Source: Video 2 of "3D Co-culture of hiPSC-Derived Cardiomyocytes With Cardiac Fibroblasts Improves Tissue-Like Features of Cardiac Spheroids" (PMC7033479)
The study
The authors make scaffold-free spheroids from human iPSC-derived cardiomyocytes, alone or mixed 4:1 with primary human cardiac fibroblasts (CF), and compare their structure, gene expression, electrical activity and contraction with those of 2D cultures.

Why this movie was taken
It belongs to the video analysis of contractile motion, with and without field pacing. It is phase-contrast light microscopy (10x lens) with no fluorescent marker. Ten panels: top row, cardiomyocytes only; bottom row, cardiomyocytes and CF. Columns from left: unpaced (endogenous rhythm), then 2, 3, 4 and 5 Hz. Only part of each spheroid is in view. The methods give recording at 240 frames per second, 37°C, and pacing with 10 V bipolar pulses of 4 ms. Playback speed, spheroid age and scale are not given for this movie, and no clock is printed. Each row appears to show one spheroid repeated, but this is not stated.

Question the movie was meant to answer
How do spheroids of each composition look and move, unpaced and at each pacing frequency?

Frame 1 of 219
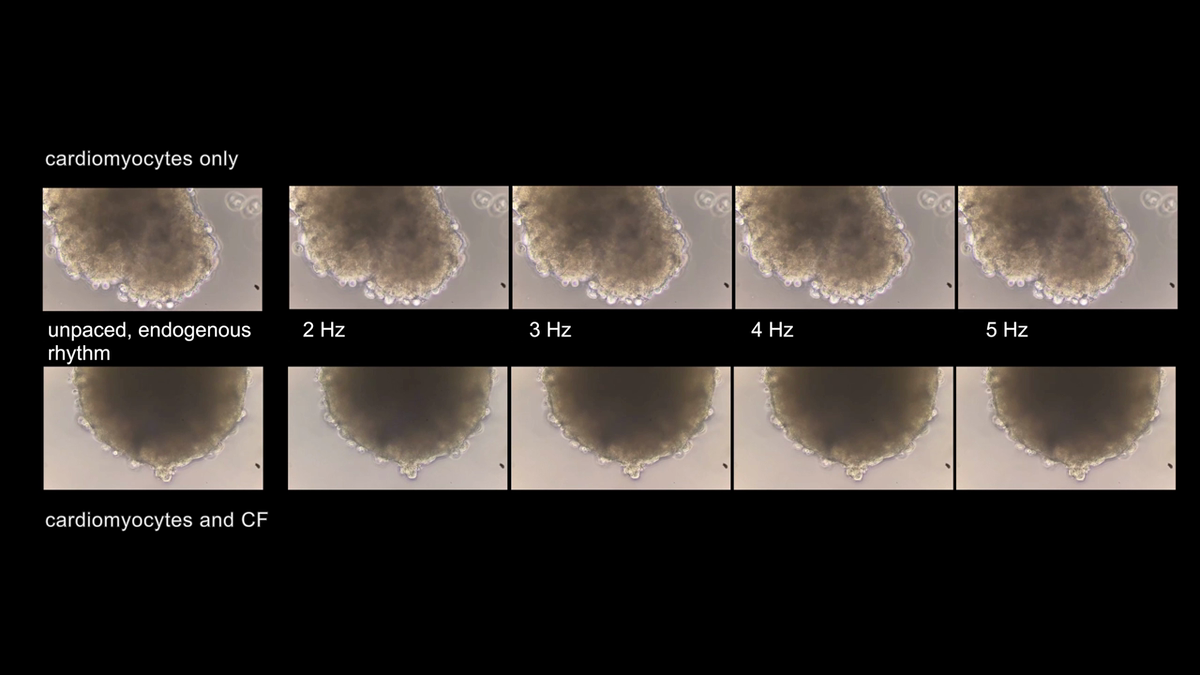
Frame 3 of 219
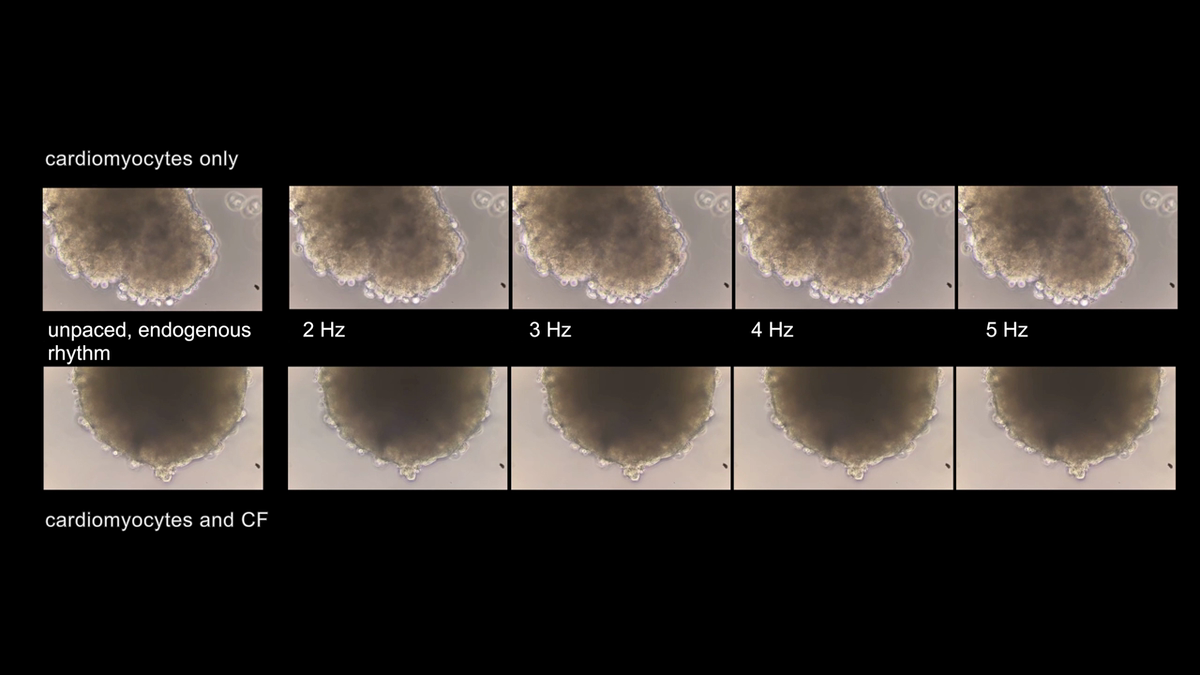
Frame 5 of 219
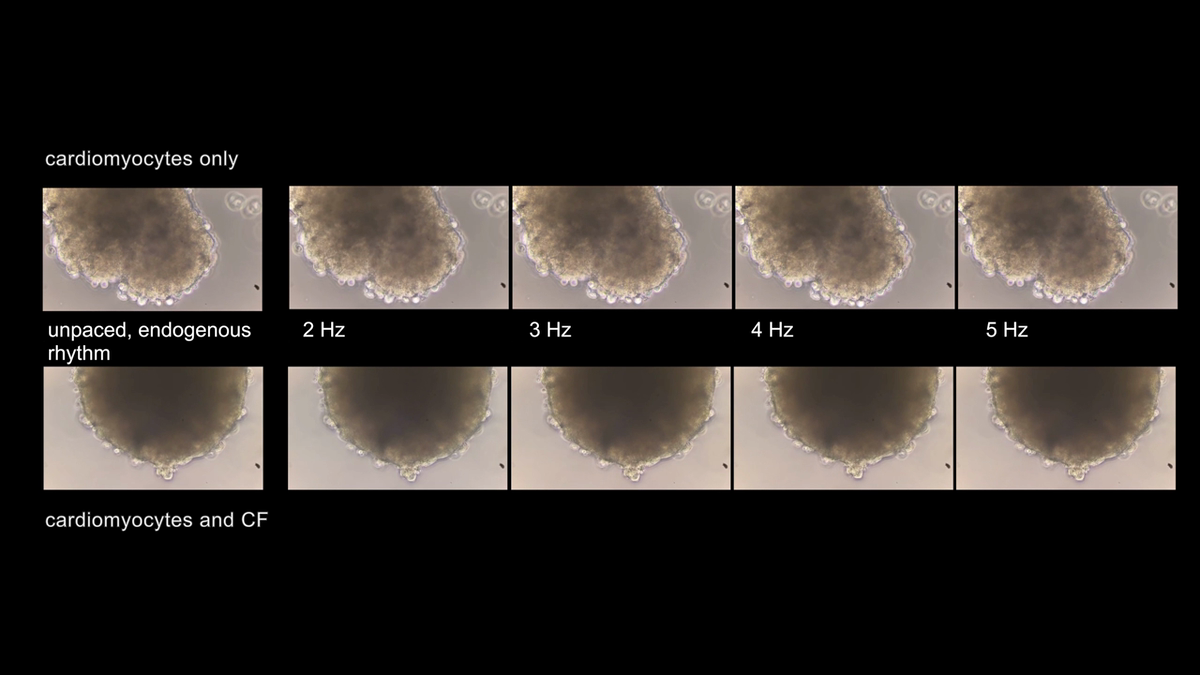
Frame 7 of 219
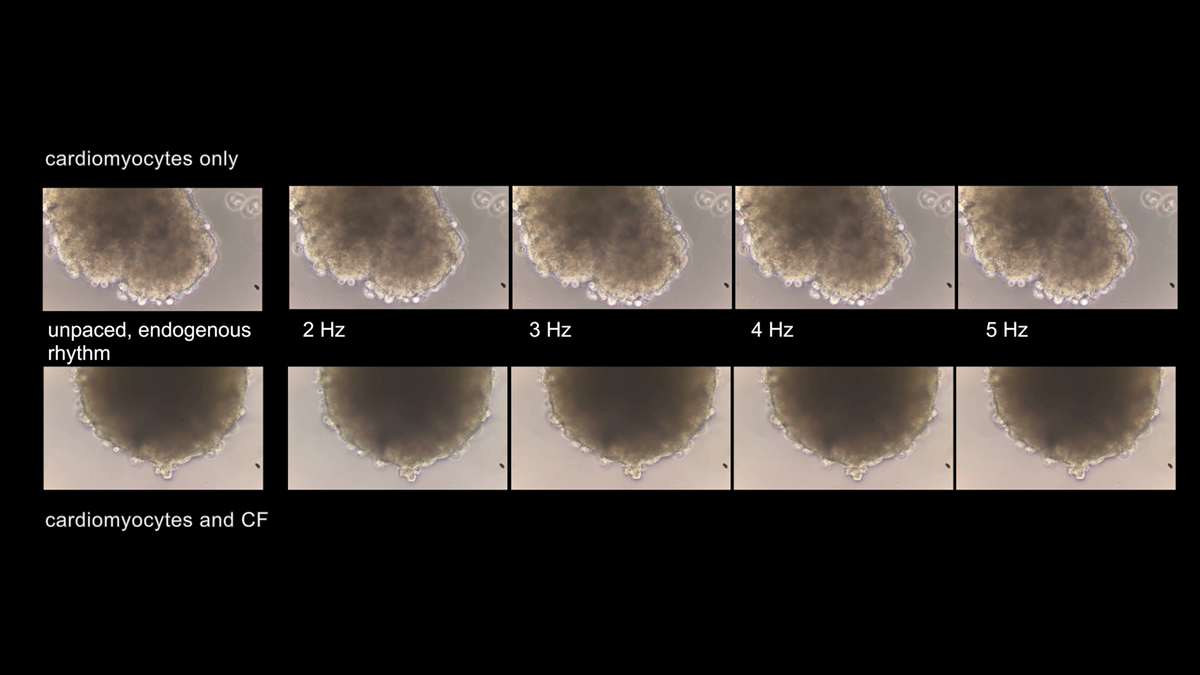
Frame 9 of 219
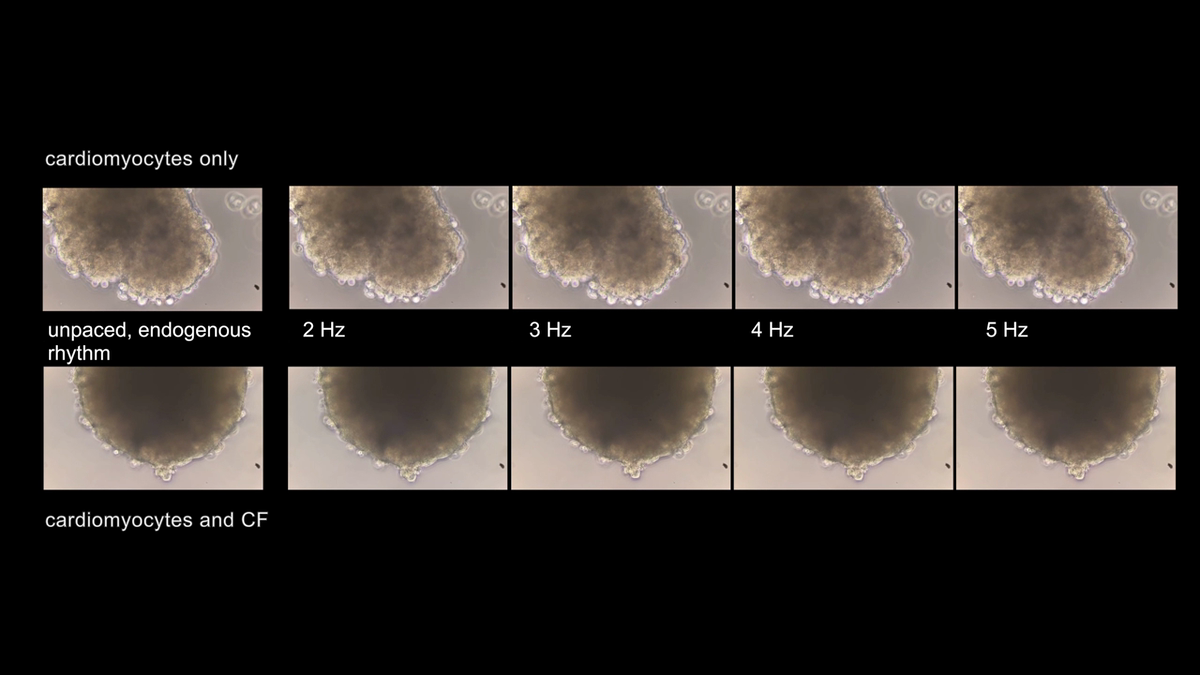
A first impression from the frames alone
Persistent strong-weak alternation of beats only in the tissue without fibroblasts. Seen: both tissues beat at the imposed rate at 4 and 5 Hz, but the cardiomyocyte-only lobe alternates strong and weak strokes to the end (weak about 0.65 of strong at 4 Hz, 0.6 at 5 Hz, only faint at 3 Hz). The mixed rim stays within about 10%. Cycles of 6.3 and 5.1 frames do not produce a two-beat sampling artefact, and the mixed tissue is sampled the same way. Known: such alternans can arise when calcium release or the action potential has not recovered between beats. Inference: fibroblasts, or the tighter tissue they build, may raise the rate at which alternans begins. One spheroid of each kind cannot separate this from ordinary spheroid variation.

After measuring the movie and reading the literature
Strong-weak beats occur with and without fibroblasts
Paced fast, the heart-cell-only ball alternates strong and weak beats, but the ball with fibroblasts also alternates, faintly and at 4 Hz with its two sides out of step, so this movie does not show that fibroblasts prevent alternation.

Heart muscle driven too fast often alternates strong and weak beats, because calcium handling or the action potential has not recovered (established knowledge). The first reader saw this in the cardiomyocyte-only spheroid alone and proposed that fibroblasts protect.

What fails comes first. The mixed spheroid alternates too. Tracked tile by tile, it shows motion at half the pacing rate in 26 of 30 usable tiles at 4 Hz and 19 of 25 at 5 Hz. At 4 Hz the right side is strong when the left is weak (15 tiles against 11), stable through the movie, so an average over the image hides it; my own whole-image measure had missed it. Whether two regions contract out of step or the spheroid rocks on alternate beats cannot be told.

What holds is a difference in size. The cardiomyocyte-only spheroid alternates in 42 of 42 tiles at 4 Hz and 41 of 41 at 5 Hz, almost all in step, and about three times more strongly. Its weak strokes are mostly near 0.8 of the strong ones at 4 Hz, milder than the 0.65 first stated, and 0.62-0.69 at 5 Hz. It lasts to the end, and sampling cannot create it. Faint period two is also present at 3 Hz, and the 2 Hz panels are not entirely clean, so a sharp threshold is not shown.

The paper agrees that alternation does not need fibroblasts to be absent. It says the pattern was occasionally seen and grew with pacing rate, and plots it in traces labelled co-culture at 3 and 4 Hz and, strongly, in an untreated co-culture control at 3 Hz. Its action-potential figure shows no shortening with fibroblasts that would favour faster recovery, though only in spontaneous beating. One caution: the Fig. 6A traces resemble the movie's cardiomyocyte-only row in rate and in an eight-beat irregular sequence. If they are one recording, a label is wrong; this is unproven and does not touch the other control.

The simplest account is spheroid-to-spheroid variation in an ordinary property of immature cardiomyocytes. With one spheroid of each kind, cause is untested: replicates, a fibroblast series, and voltage or calcium at fast rates are missing here, and the three other movies contain no such pacing. Replicated engineered heart tissues showed alternans with and without fibroblasts, apparently less often with them but not significantly (PMC13387363). In rat monolayers myofibroblasts promoted out-of-step islands (PMC4829862). The only part left as new is the out-of-step mixed spheroid, a single case.

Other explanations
1. Fibroblasts or compaction reduce alternans or raise its rate. For: threefold smaller local signal in 1 mixed against 1 pure spheroid; lower but non-significant incidence in PMC13387363. Against: 1 of 1 mixed spheroid here alternates; 3 of 3 co-culture-labelled traces alternate; Fig. 5 shows no shorter action potential in co-culture (APD bars if anything longer, under spontaneous activity). As 'absent with fibroblasts': refuted. As an average reduction: untested, about 10%.
2. Label or trace mix-up. Fig. 6A (labelled co-culture) resembles the movie's cardiomyocyte-only row: unpaced about 461 against 457 ms (mixed 638 ms); 2 Hz sequence aligns over 8 beats (interval r 0.95, amplitude r 0.94, best of 15 offsets, permutation p about 0.012). Against: only partial overlap, hand-read values, the amplitude r exceeds 0.8 at many offsets simply because both alternate, 2 Hz pacing against a 2.2 Hz own rhythm could recreate it, and the text's 'smoother' co-culture fits the movie labels. Unresolved, about 35%; compatible with the best explanation and not touching Fig. 7B or the mixed row.
3. Mixed signal is rocking: a small tilt of the spheroid on alternate beats would move left and right rims oppositely. Cannot be separated from two regions contracting out of step; either still requires alternate beats to differ. About 40% for the spatial pattern.
4. Sampling artefact: excluded for 4-5 Hz in the pure spheroid and for the larger mixed tiles, under 3%.
5. Local dropout of excitation on alternate beats in part of the tissue: cannot be excluded without voltage, about 10%.
6. Opacity hides motion of the mixed core: possible, about 5%.

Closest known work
Nearest: PMC13387363 (read by search words). Cardiomyocyte-only against cardiomyocyte + fibroblast engineered heart tissue: voltage and calcium alternans in both, apparently rarer in co-culture, not significant. Same question, with replicates; differs in tissue format and readout. 
PMC7033479 (source, opened): the same alternans, without the comparison.
PMC4829862 (read by search words): rat monolayers with 30% myofibroblasts; islands of opposite alternans phase, more with more myofibroblasts. Resembles the out-of-step sides of the mixed spheroid; differs in species, 2D, and voltage readout.
PMC11666346 (read by search words): strong-weak alternation in hiPSC-cardiomyocyte sheets, suppressed by SR-calcium drugs; trigger is isoproterenol.
PMC7284308 (read by search words): microtissues with fibroblasts paced 1-3 Hz; no alternans hit. PMC10828555: opened, no match. PMC11458432: title and opening only, on matrix stiffness and alternans threshold.
Left as new: only the spatially opposite phase of contraction in one mixed spheroid at 4 Hz.

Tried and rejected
Whole-image component as the test of the mixed tissue: it gave 'none at 4 Hz', overturned by tiles. Sampling artefact: simulated, rejected. Video_3 calcium alternation: kept frames too sparse. Video_1 beat detection failed, so nothing is concluded. Fig. 6A as the same recording as the pure row: suggestive, not proven. A check phases were unusable across patches because displacement signs were inconsistent; fixed in a check.

